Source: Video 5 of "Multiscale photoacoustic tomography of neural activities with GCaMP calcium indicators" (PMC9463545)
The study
The authors test whether photoacoustic imaging (laser pulses in, ultrasound out) can record neural activity through the calcium indicator GCaMP, in fly brains and in mouse brain tissue.

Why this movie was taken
It tests photoacoustic computed tomography (PACT) through a scattering layer. A live acute coronal slice (300 µm thick) from a 3-month-old GCaMP6f transgenic mouse lies under a 2-mm-thick tissue-simulating scattering medium (inset, top right) and is perfused with high-potassium solution, meant to depolarise neurons. GCaMP6f absorbs more light when it binds calcium; excitation is at 488 nm. Left: baseline photoacoustic amplitude in grey (normalised, 0-1), overlaid with fractional amplitude change in colour (0-20%). Cortex, hippocampus, diving vessels and dorsal third ventricle are labelled; a dashed ellipse marks a region. Right: a yellow PACT trace (scale 3%, 10 s), probably from the ellipse, though this is not stated. A printed clock runs from 3.0 to 67.0 s, with labels for perfusion. PACT acquires 10 frames per second at about 100 µm in-plane resolution. Scale bar 1 mm.

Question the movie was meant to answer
Does the photoacoustic signal of the slice change with high-potassium perfusion when imaged through the scattering medium, and if so where and when?

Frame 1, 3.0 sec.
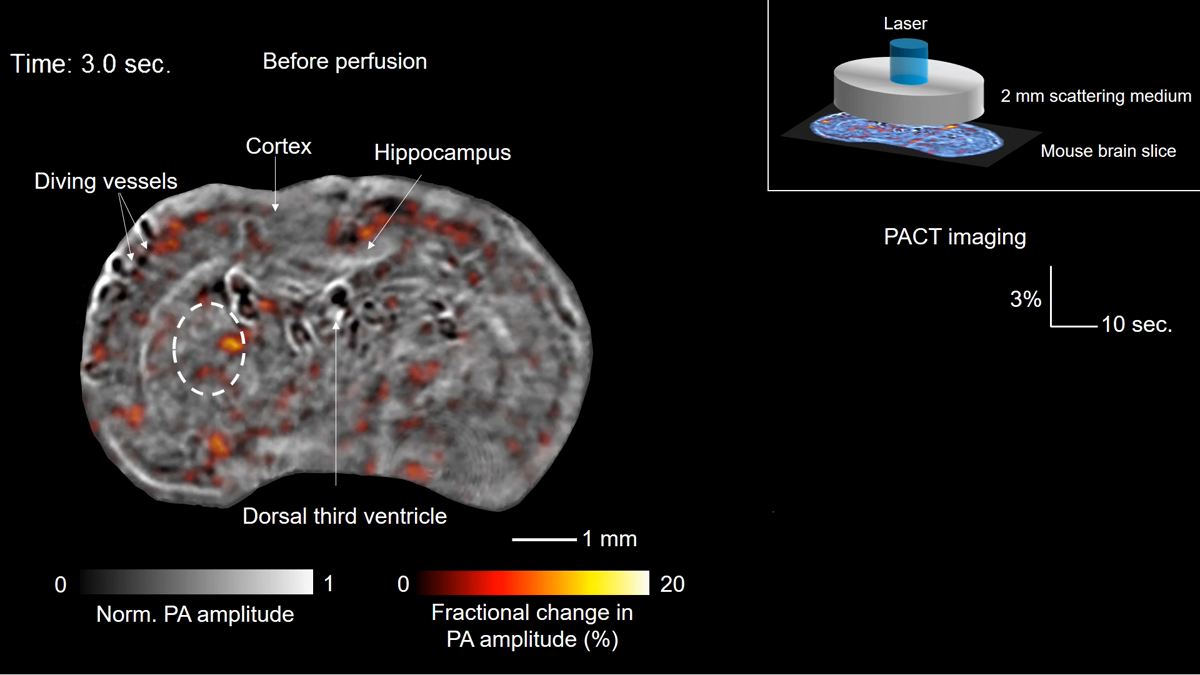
The slice is a cut-out piece of living brain, with neurons, glia and local synapses intact but no circulation, so oxygen and ions reach its cells from the bath. At rest, neurons keep potassium high inside and cytosolic calcium very low. Raising external potassium should shrink the potassium gradient, depolarise them and open voltage-gated calcium channels. Calcium entering would bind the calmodulin part of GCaMP6f, whose chromophore then absorbs more 488-nm light and emits a stronger ultrasound wave. Each resolvable spot, about 100 µm wide, pools many cell bodies and processes, so the readout is population calcium, not single spikes.

The slice is now unstimulated, labelled "Before perfusion", and no trace has been drawn. Baseline absorption outlines cortex, hippocampus, ventricular borders and diving vessels, where residual haemoglobin probably contributes. The ellipse encloses deep tissue lateral to the ventricles, probably striatum. Even before potassium arrives, small patches of fractional change dot the cortex and deep tissue, including one of roughly 10% at the ellipse's medial edge. These could be spontaneous calcium activity, but measurement noise through the scattering layer is as plausible, so they set the background a potassium response must exceed.

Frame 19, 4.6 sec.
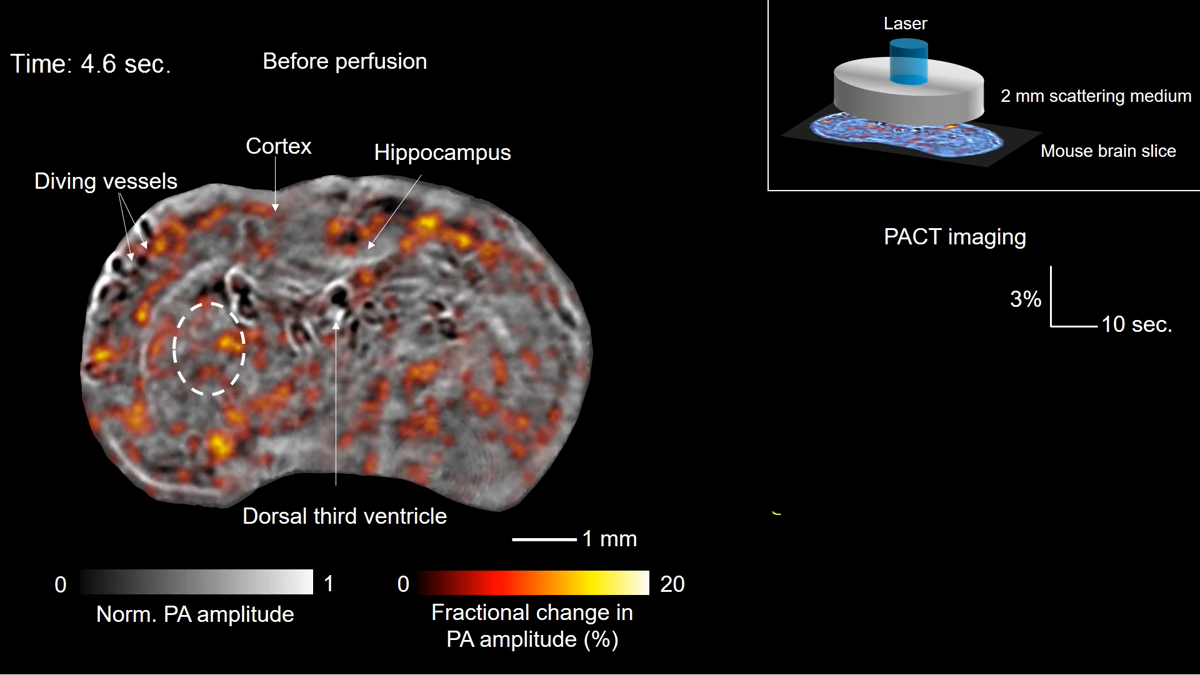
The slice's signal is already rising before the label reports any potassium. Over 1.6 s, fractional change strengthens and spreads in cortex of both hemispheres, including the strip above the hippocampus (to roughly 15%), and in deep and ventral tissue. Many patches present at the start intensify in place and new ones join them, with no front crossing the slice.

Synchronous spontaneous calcium entry is a weak explanation, because unstimulated acute slices are usually fairly quiet and these distant regions have no obvious common drive. A shared drift in laser energy or baseline could raise scattered sites together, though early arrival of potassium cannot be excluded. In the ellipse, the medial patch flickers without a sustained rise, and the first stretch of trace, if it comes from there, is nearly flat. The pre-stimulus background is therefore drifting as well as patchy, so a potassium response must be larger or better timed to perfusion than this.

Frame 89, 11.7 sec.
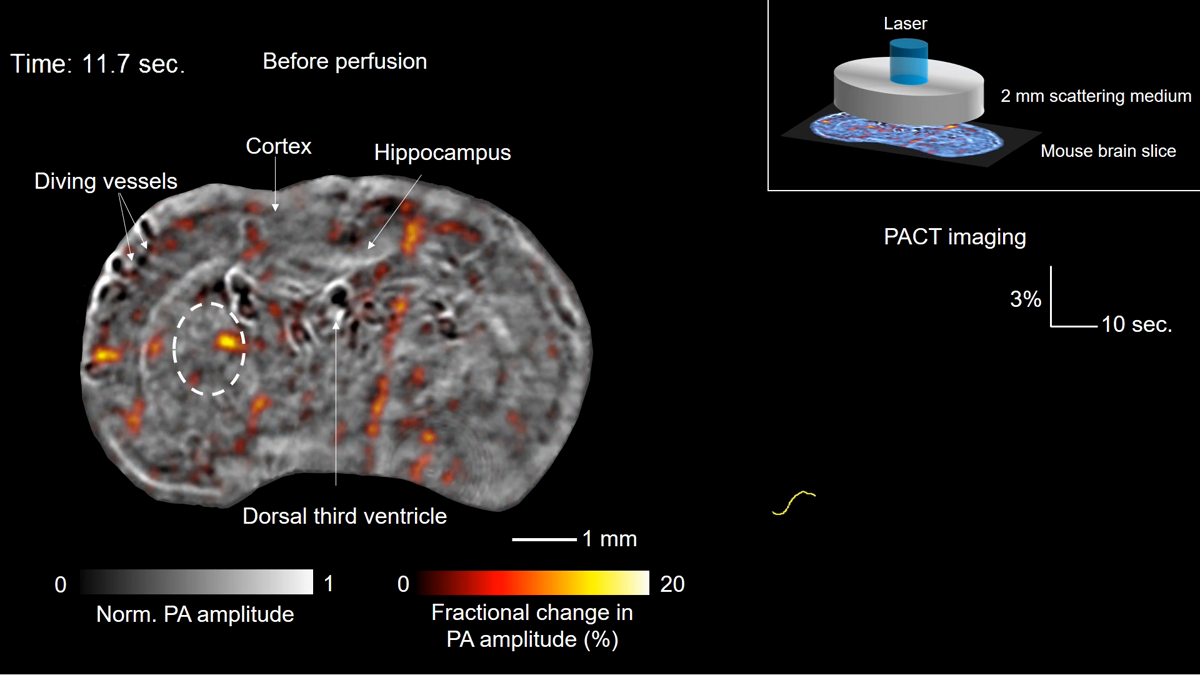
The slice mostly returns toward baseline, still before the labelled perfusion. Scattered fractional change in cortex and deep tissue persists until about 8 s, then fades over the next few seconds, most clearly in the cortex near the diving vessels and ventrally. That weakens the idea that potassium arrived early, since a maintained potassium load should keep neurons depolarised. The fade is about 2 percentage points at moderate and strong spots alike, as a passing drift in laser energy or baseline would give, though brief spontaneous activity is not ruled out.

The ellipse behaves unevenly: its medial patch strengthens to roughly 15% and stays high, while the weak signal across the rest of it fades. The trace climbs about 1% before levelling off at about 9 s. It resembles the medial patch but not the ellipse's summed signal, which falls, so it cannot yet be tied to this region. Local calcium entry could sustain the patch, but so could slow noise, and a similarly strong spot persists in lateral cortex. In the opposite hemisphere, a narrow, nearly straight band runs from cortex to ventral tissue. It crosses anatomical boundaries, so it is more likely a reconstruction or motion artefact than a neural pathway. A potassium response must therefore exceed this 1% unstimulated rise.

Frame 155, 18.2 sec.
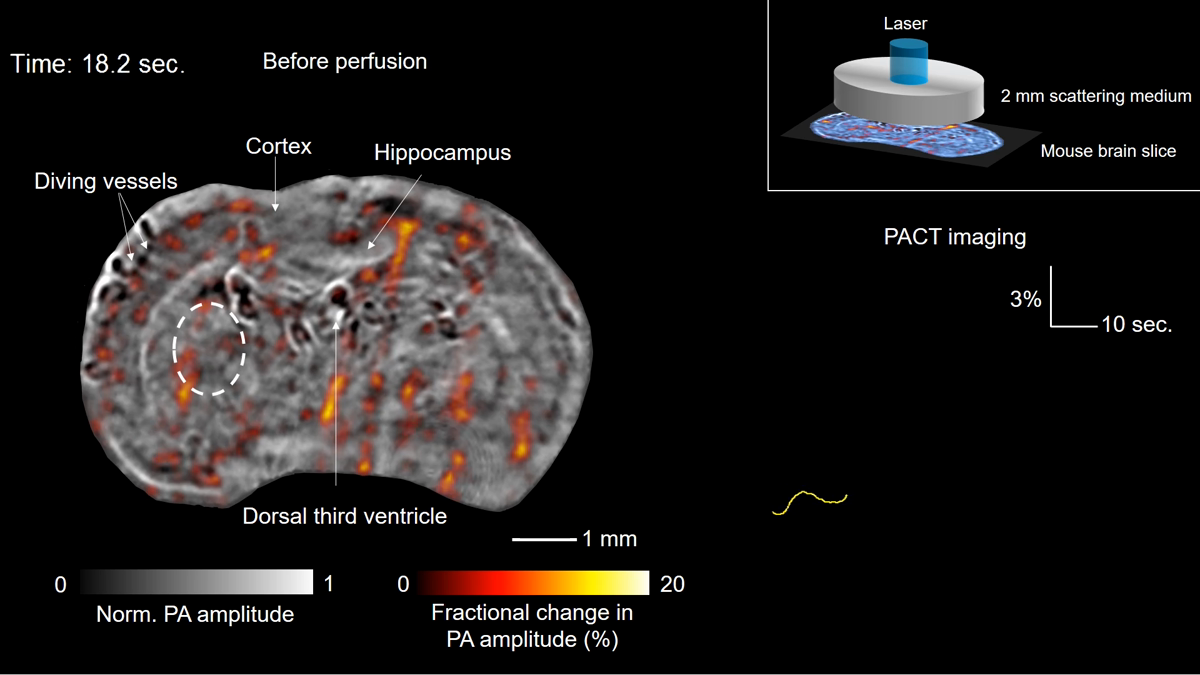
The slice is still unstimulated, and its fractional change is rearranging without becoming a sustained response. Inside the ellipse, the medial patch fades after about 15 s and is nearly gone by 18.2 s, as a weaker one grows at the ventrolateral edge. The trace slips about 0.5% from its peak, then partly recovers from about 17.4 s, as expected if gains and losses nearly cancel across the region. The strong lateral cortical spot fades over much the same seconds, so neither marks a lasting calcium source.

GCaMP6f usually decays within about a second after brief activity, so patches this long-lived would need prolonged or repeated calcium entry; slow noise is probably simpler. In the opposite hemisphere, a streak running from cortex past the lateral hippocampus strengthens, while a ventral streak loses about half its signal and breaks up, and a parallel one appears about 0.7 mm away, beside the midline, by 16 s. Parallel streaks cutting across anatomy strengthen the artefact reading over spread along axons. Local changes of 10–15% therefore occur without potassium, while the regional trace wanders by only about 1%.

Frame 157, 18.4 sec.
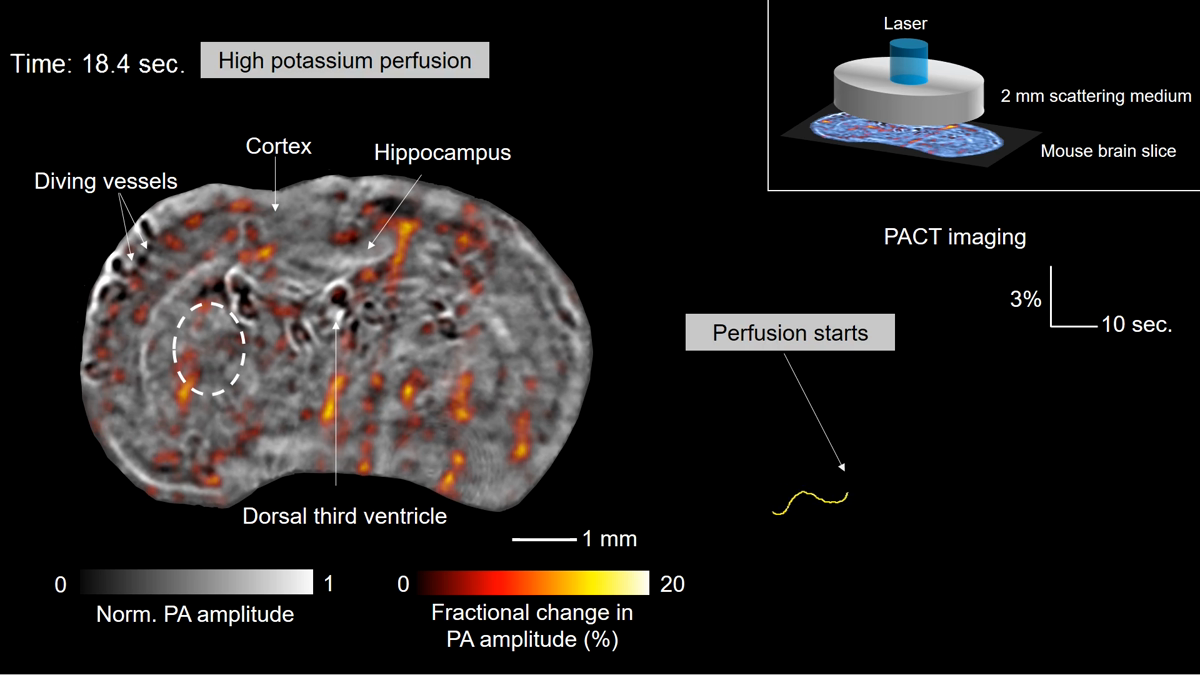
High-potassium perfusion is now labelled as starting, but the slice has not visibly responded, as expected only 0.2 s in. The cortical and deep patches, the weak spot at the ellipse's ventrolateral edge and the streaks in the opposite hemisphere all keep their places and strengths, so they predate the stimulus and cannot be credited to it.

Potassium must first replace the bath solution, then diffuse between cells into the slice. At rates known for brain tissue, that takes roughly 15 s to reach the middle of a 300-µm slice exposed on both faces, and longer if only one face is exposed. Neurons near an exposed face should depolarise first, so the pooled calcium signal would probably climb over seconds to tens of seconds rather than jump. The trace was already recovering upward when perfusion began, so a small continued rise would not by itself show potassium-driven calcium entry.

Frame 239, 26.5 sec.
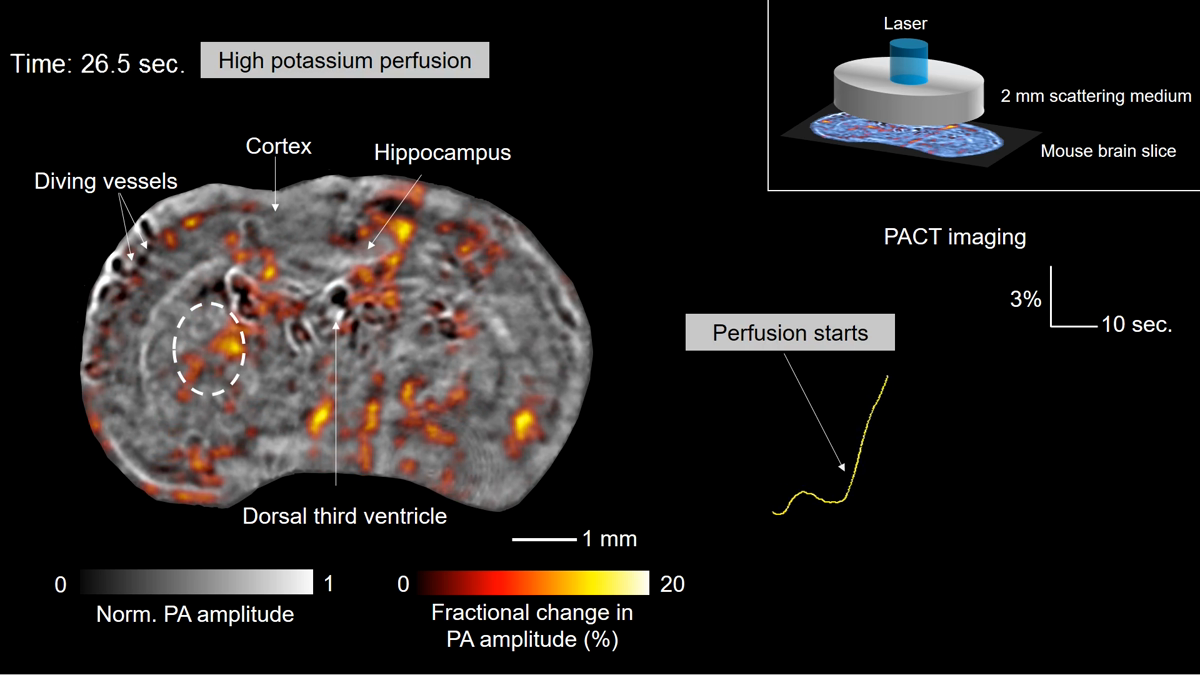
The slice now gives its first response clearly above background in the trace, which climbs about 6% in 8 s, several times its 1% unstimulated wander, and is still rising. This fits potassium depolarising neurons near the exposed face first and holding their calcium channels open as deeper cells join. However, the upturn began near 17.4 s, about a second before the label, and was steep by 19–20 s. Potassium cannot act before it arrives, so smoothing of the trace or an imprecise label must account for that lead.

The mapped response is later and local. In the ellipse, the ventrolateral patch first weakens and the whole region is at its dimmest near 20 s. A medial patch then appears by 21 s and reaches roughly 15–18% by 24 s, staying strong. It lies where the unstimulated patch did: perhaps a responsive cell group, perhaps a noise-prone site. A start a few seconds after perfusion suits potassium reaching the nearest cells.

Tissue around the dorsal third ventricle and medial hippocampus, and the opposite cortex, also strengthens by 24 s. Even so, only about a third of the slice shows visible change, less than the half that did so near 5 s without potassium. That patchiness argues against a uniform laser drift so far, but perfusion-induced movement or cell swelling could contribute, and the ventral streak predates potassium.

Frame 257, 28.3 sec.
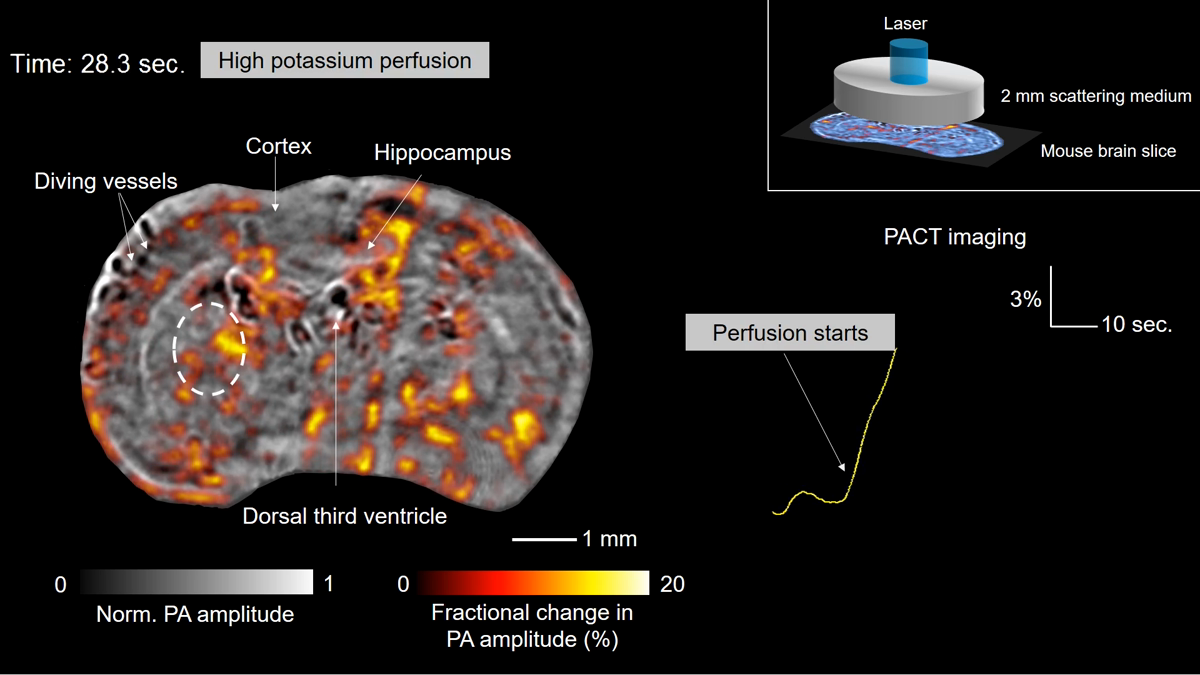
The slice's response is still building, with no sign that the calcium load or the indicator is saturating. The trace adds about 1.4% in 1.8 s, slightly faster than its average since perfusion began. GCaMP6f is known to respond within a few hundred milliseconds, so this climb probably reflects potassium reaching and depolarising more cells, though temporal smoothing could also stretch it.

The map now joins in: visible change spreads from about a third to half of the slice, for the first time matching the unstimulated episode near 5 s. Sites already active strengthen and widen in place, and weaker ones emerge in both hemispheres. The ellipse's medial patch spreads slightly across its border, near 16–18%, while the rest of the ellipse stays weak. The opposite hemisphere's hippocampal–cortical band intensifies, and its ventral patches multiply. Simultaneous gains at distant sites favour bath-wide delivery over one spreading depolarisation, although such a wave would move only about 0.1 mm in this time. They would equally suit a shared rise in laser energy or baseline. The quiet dorsal midline cortex cannot exclude that, because changes below about 4% are not displayed. The band crosses tissue boundaries, so some of its gain may be artefact.

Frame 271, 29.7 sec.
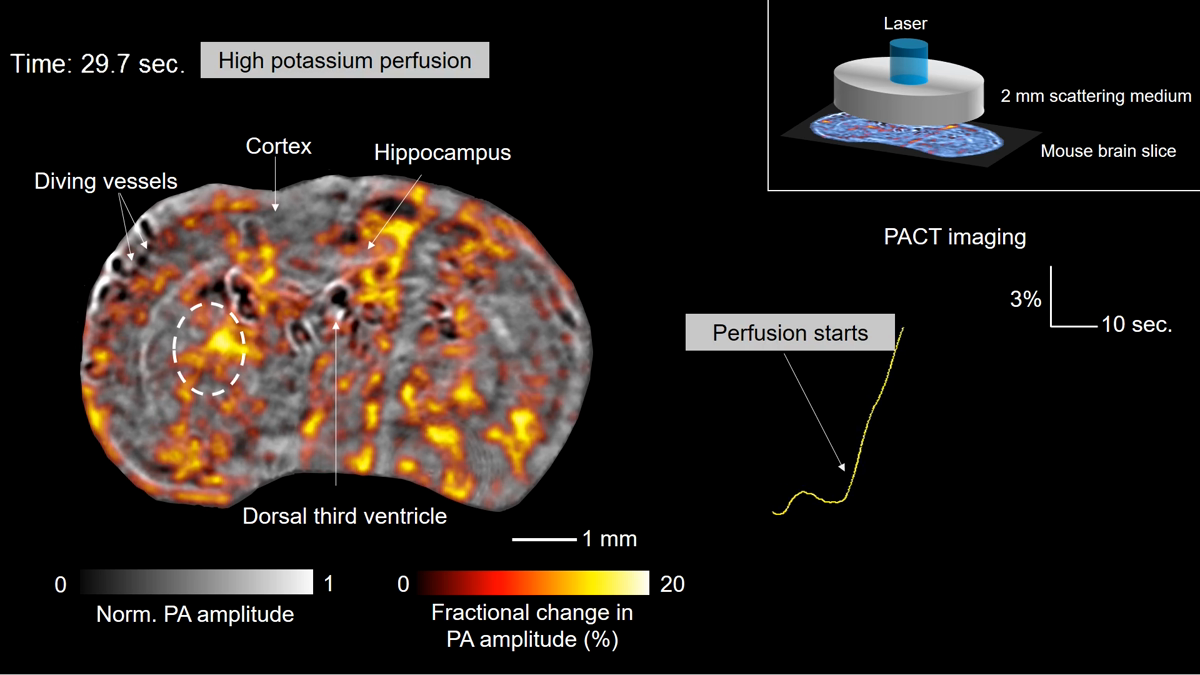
The ellipse's tissue is now gaining signal beyond its medial patch. Over 1.4 s the strong region extends about 0.3 mm laterally, toward the ellipse's centre, its core approaches 18–20%, and weak signal appears even in its dorsal half. That edge moves at roughly 0.2 mm/s, several times faster than spreading depolarisation in other brain slices (about 0.03–0.07 mm/s [PMC8094470]) and too fast for potassium diffusing sideways through tissue. More likely, neighbouring cells were already gaining calcium from the bath-wide potassium load and are now emerging above the background. Glutamate released from depolarised terminals could help, but the movie cannot test that.

The trace gains another 1%, at nearly the same slope, so the regional calcium load shows no plateau. The ellipse's expansion supports it as the trace's source, though ventral tissue in both hemispheres strengthens too, with separate patches beginning to merge, and faint change reaches midline dorsal cortex. Over the last 4 s, moderate and strong sites across the slice have risen by much the same 3–4 percentage points. Potassium reaching all cells together could do that, but a shared rise in laser energy or baseline would look the same. The differences already present between sites could reflect potassium access, cell health or GCaMP6f expression, though uneven light delivery or reconstruction error remains possible.

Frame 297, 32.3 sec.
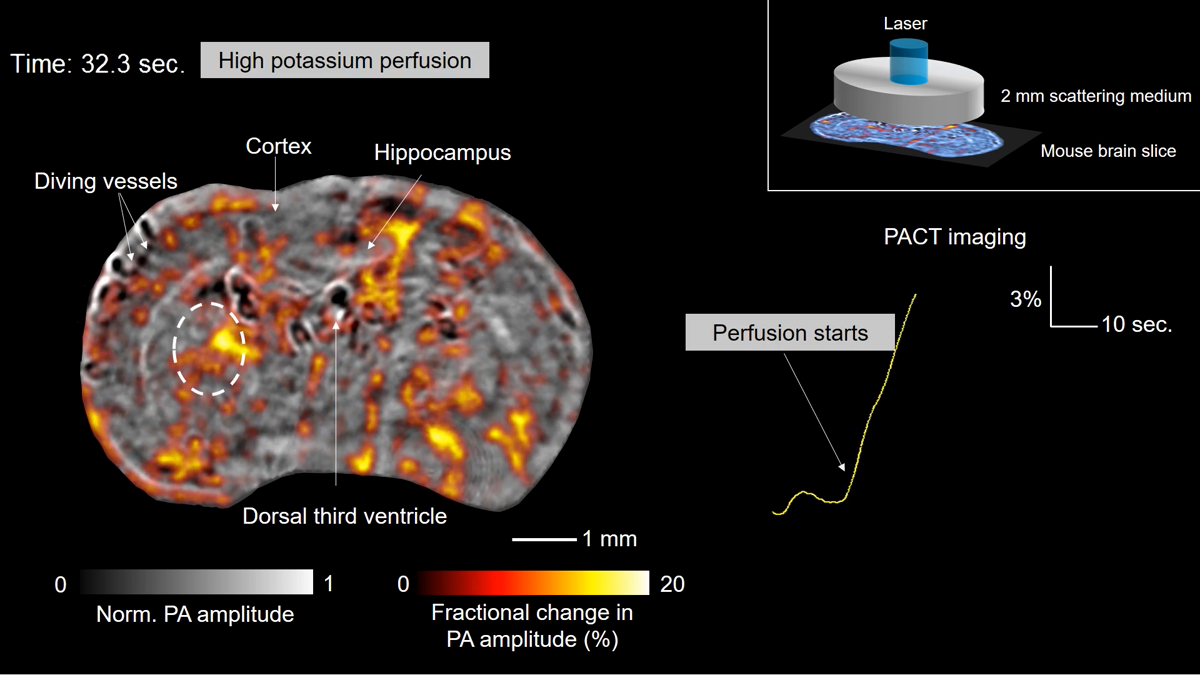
The slice's regional response and its mapped pattern now diverge. The trace gains another 1.8% in 2.6 s, to nearly 10% above its level at perfusion onset, with its slope hardly changed. Meanwhile, fractional change gradually recedes in cortex and in deep and ventral tissue of both hemispheres, and the opposite hippocampal band narrows. In the ellipse, the core stays near 18–20%, but its extension toward the centre shrinks back to the medial edge.

The earlier reading of that extension as recruitment, and as support for the ellipse being the trace's source, now looks weaker.

Calcium-channel inactivation and calcium pumping could lower calcium during maintained depolarisation, but a decline shared by distant sites while the trace climbs is hard to explain that way alone. The loss is about 1 percentage point whether a site was moderately or strongly active, as a common dip in laser energy or baseline would produce; the trace may be smoothed or corrected for it. The persistent medial core remains the best candidate for a sustained potassium-driven calcium response.

